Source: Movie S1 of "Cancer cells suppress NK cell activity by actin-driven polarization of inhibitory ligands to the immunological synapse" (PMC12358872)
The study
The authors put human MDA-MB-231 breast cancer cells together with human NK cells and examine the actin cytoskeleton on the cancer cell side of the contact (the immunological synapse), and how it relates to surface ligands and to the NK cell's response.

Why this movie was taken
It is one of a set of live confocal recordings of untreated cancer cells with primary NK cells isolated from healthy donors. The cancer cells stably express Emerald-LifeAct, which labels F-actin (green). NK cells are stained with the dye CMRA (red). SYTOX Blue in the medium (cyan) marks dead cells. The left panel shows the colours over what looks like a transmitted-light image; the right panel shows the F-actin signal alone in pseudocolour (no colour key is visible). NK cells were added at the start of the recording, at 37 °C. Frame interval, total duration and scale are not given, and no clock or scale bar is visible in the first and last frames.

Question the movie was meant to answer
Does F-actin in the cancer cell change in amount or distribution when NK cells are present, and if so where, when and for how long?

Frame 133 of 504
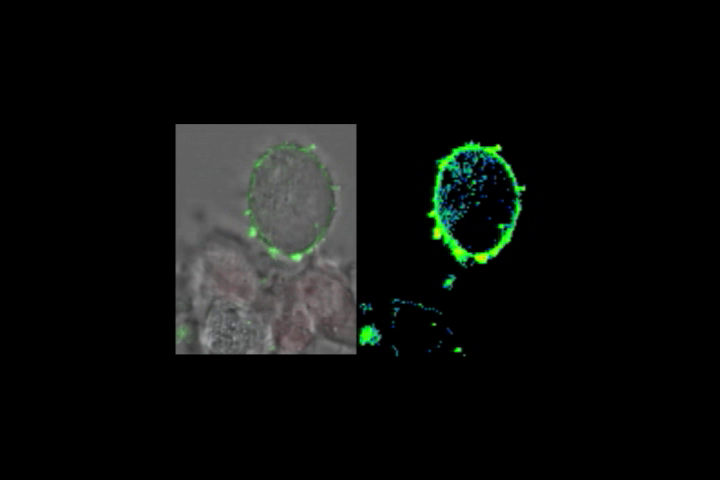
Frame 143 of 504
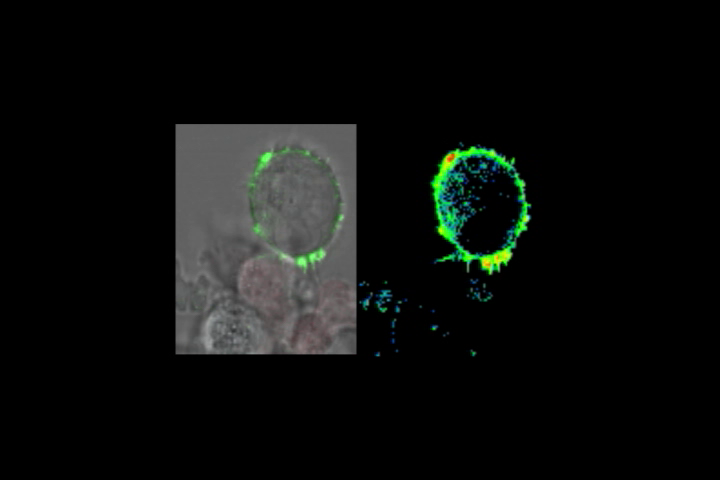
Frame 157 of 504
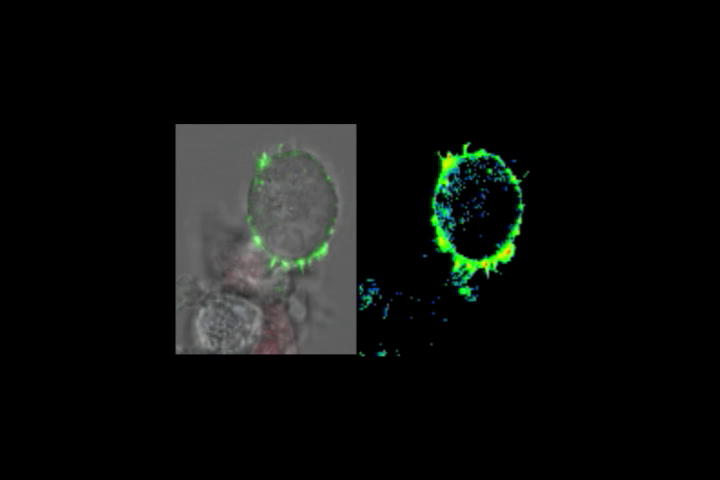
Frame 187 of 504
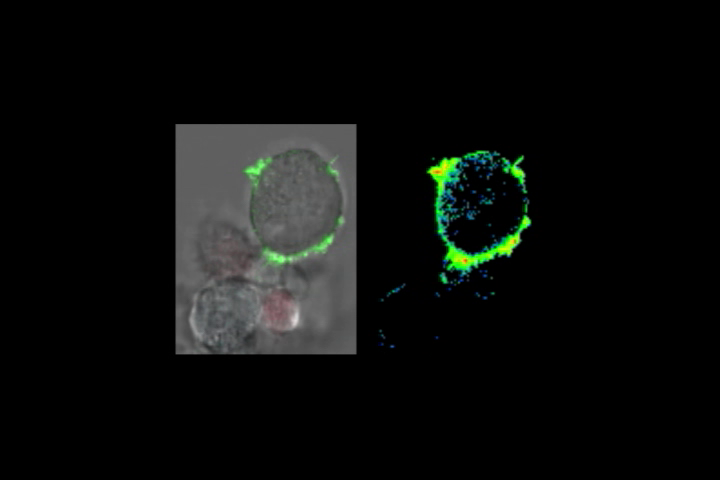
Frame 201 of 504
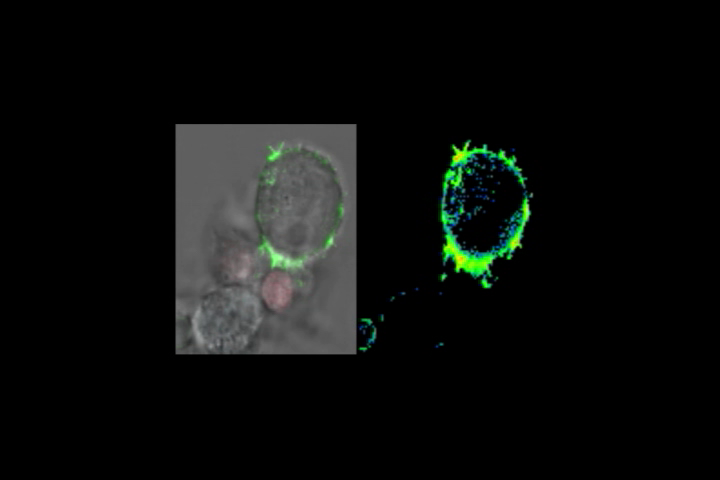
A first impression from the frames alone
The cortex thins under an NK contact while F-actin thickens at its edges. Seen: at frames 143, 230-235, 283 and 397 the rim where a CMRA-stained NK cell abuts is thin, straight or slightly concave, and dense LifeAct signal sits beside it. Counterexamples are also seen: at frames 201, 345 and 388 actin lies at the interface itself. Inference: the contact may pass through stages, with actin at the interface first, then cleared centrally and kept at the edges, as is known for the NK or T cell side of a synapse. NK pressure or cortical flow could give the same pattern mechanically. If a stage is involved, scoring a contact as actin-rich or actin-poor from one time point could misclassify it.

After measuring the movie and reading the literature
One immune-cell contact sits on thinned cancer-cell actin
In 33 of 41 measured contact arcs the cancer cell's actin was thicker than its average where a killer cell touched it; during one contact of roughly 8 minutes it was thin, with an older thick patch on one side, and no stage with a thin centre between two thick edges was found.

The claim needs contact age, depth and a mechanical control; none of these could be tested here. What can be tested is whether the rim under NK cells is thin with thick edges, and in this movie it usually is not.

The file holds about 106 distinct images. I outlined the cancer cell, measured rim actin at every angle and marked where NK cells lay within 6 pixels. In 33 of 41 contact arcs the core held more actin than the cell's median, with a median of 2.8 times. When the arcs were rotated together around the cell, none of 150 rotations reached that value. No arc had both flanks more than 1.5 times its core, whereas rotated arcs usually gave about six. The arcs come from a few NK cells seen repeatedly on one target cell, so this describes one cell.

Of the reader's frames, 283 and 397 are not thin (2.9 and 2.1 times median), although 283 is lower than both its neighbours, and 143 is near average. Frames 220-235 are thin: 0.45-0.75 times, with dense actin on one side only.

That thin contact is one event. The stretch of rim had held 2-4 times the median, began falling about two images before a large NK cell arrived, fell most on arrival, and recovered from about one image after it left. No other stretch in the movie fell as far, which favours a link to the NK cell. Against a link, the same stretch was equally low early on with no NK cell there, and an earlier NK cell at that place did not lower it. The dense flank was there before and faces another NK cell. My reading, which is inference, is a polarised cell crossed by a second NK cell that flattens a region already losing actin. Local loss triggered by contact remains possible; one confocal plane and one event cannot decide.

Core actin did not fall with time in any of three frame groups, though these are small and NK cells were not tracked singly. The other five movies were judged by eye: S2 and S3 show actin at contacts, S4 and S5 weak rims in failing cells, and S6 a gap under the NK in a dying cell.

The paper sorts conjugates into actin-rich and actin-poor. Its panels of this movie skip most of the thin contact by my time estimate. Early accumulation followed by central clearing is known in the killer T cell. What remains is one cancer cell with a rich and a poor contact region together, seen once.

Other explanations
(1) NK contact itself triggers local loss of target cortex or protrusions, about 30%: one event, tight timing; against it the early decline, the earlier NK contact without loss, and low actin there without an NK.
(2) Staged contact, rich then cleared to the edges, about 5%: predicts rings and falling core with time; 0 of 41 rings, and core against time shows no fall in three frame groups used as a proxy for contact age (Spearman +0.35, n=8; +0.60, n=8; -0.10, n=17; all p>0.1). The groups are small and not tracked single contacts.
(3) Plane or overlay effect, about 15%: red overlay alone is unlikely because the pseudocolour panel also falls and the rim is still low at 244 with the NK gone; a change of plane or tilt is not excluded.

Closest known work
PMC12358872 (source, opened in part): same cells; describes actin-rich and actin-poor contacts as classes of conjugates. Left as new: one target cell showing both kinds at different contacts, seen once.
PMC4448150 (opened around search words): in the killer T cell, actin accumulates, then clears centrally with a dense perimeter within 1 min. Same sequence as proposed, but on the killer side; not reproduced here on the cancer side.
PMC10585106 (opened around search words) and PMC6563383: reviews; clearing on the lymphocyte side, accumulation on the resistant cancer side.
PMC8181408 (abstract only): leukaemia target cells accumulate actin at NK contact.

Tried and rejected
Green-channel segmentation failed in many images and was replaced by the pseudocolour outline. Rejected: rings as a regular state (0 of 41); frames 283 and 397 as thin rims; overlay as sole cause; fall of core actin with time in three groups (small n). My first draft said "nearly all" contacts were thick and that later contacts stayed at 2-7 x; the counts are 33 of 41 and cores of 1.25-7.0 x after image 262. Checks failed.

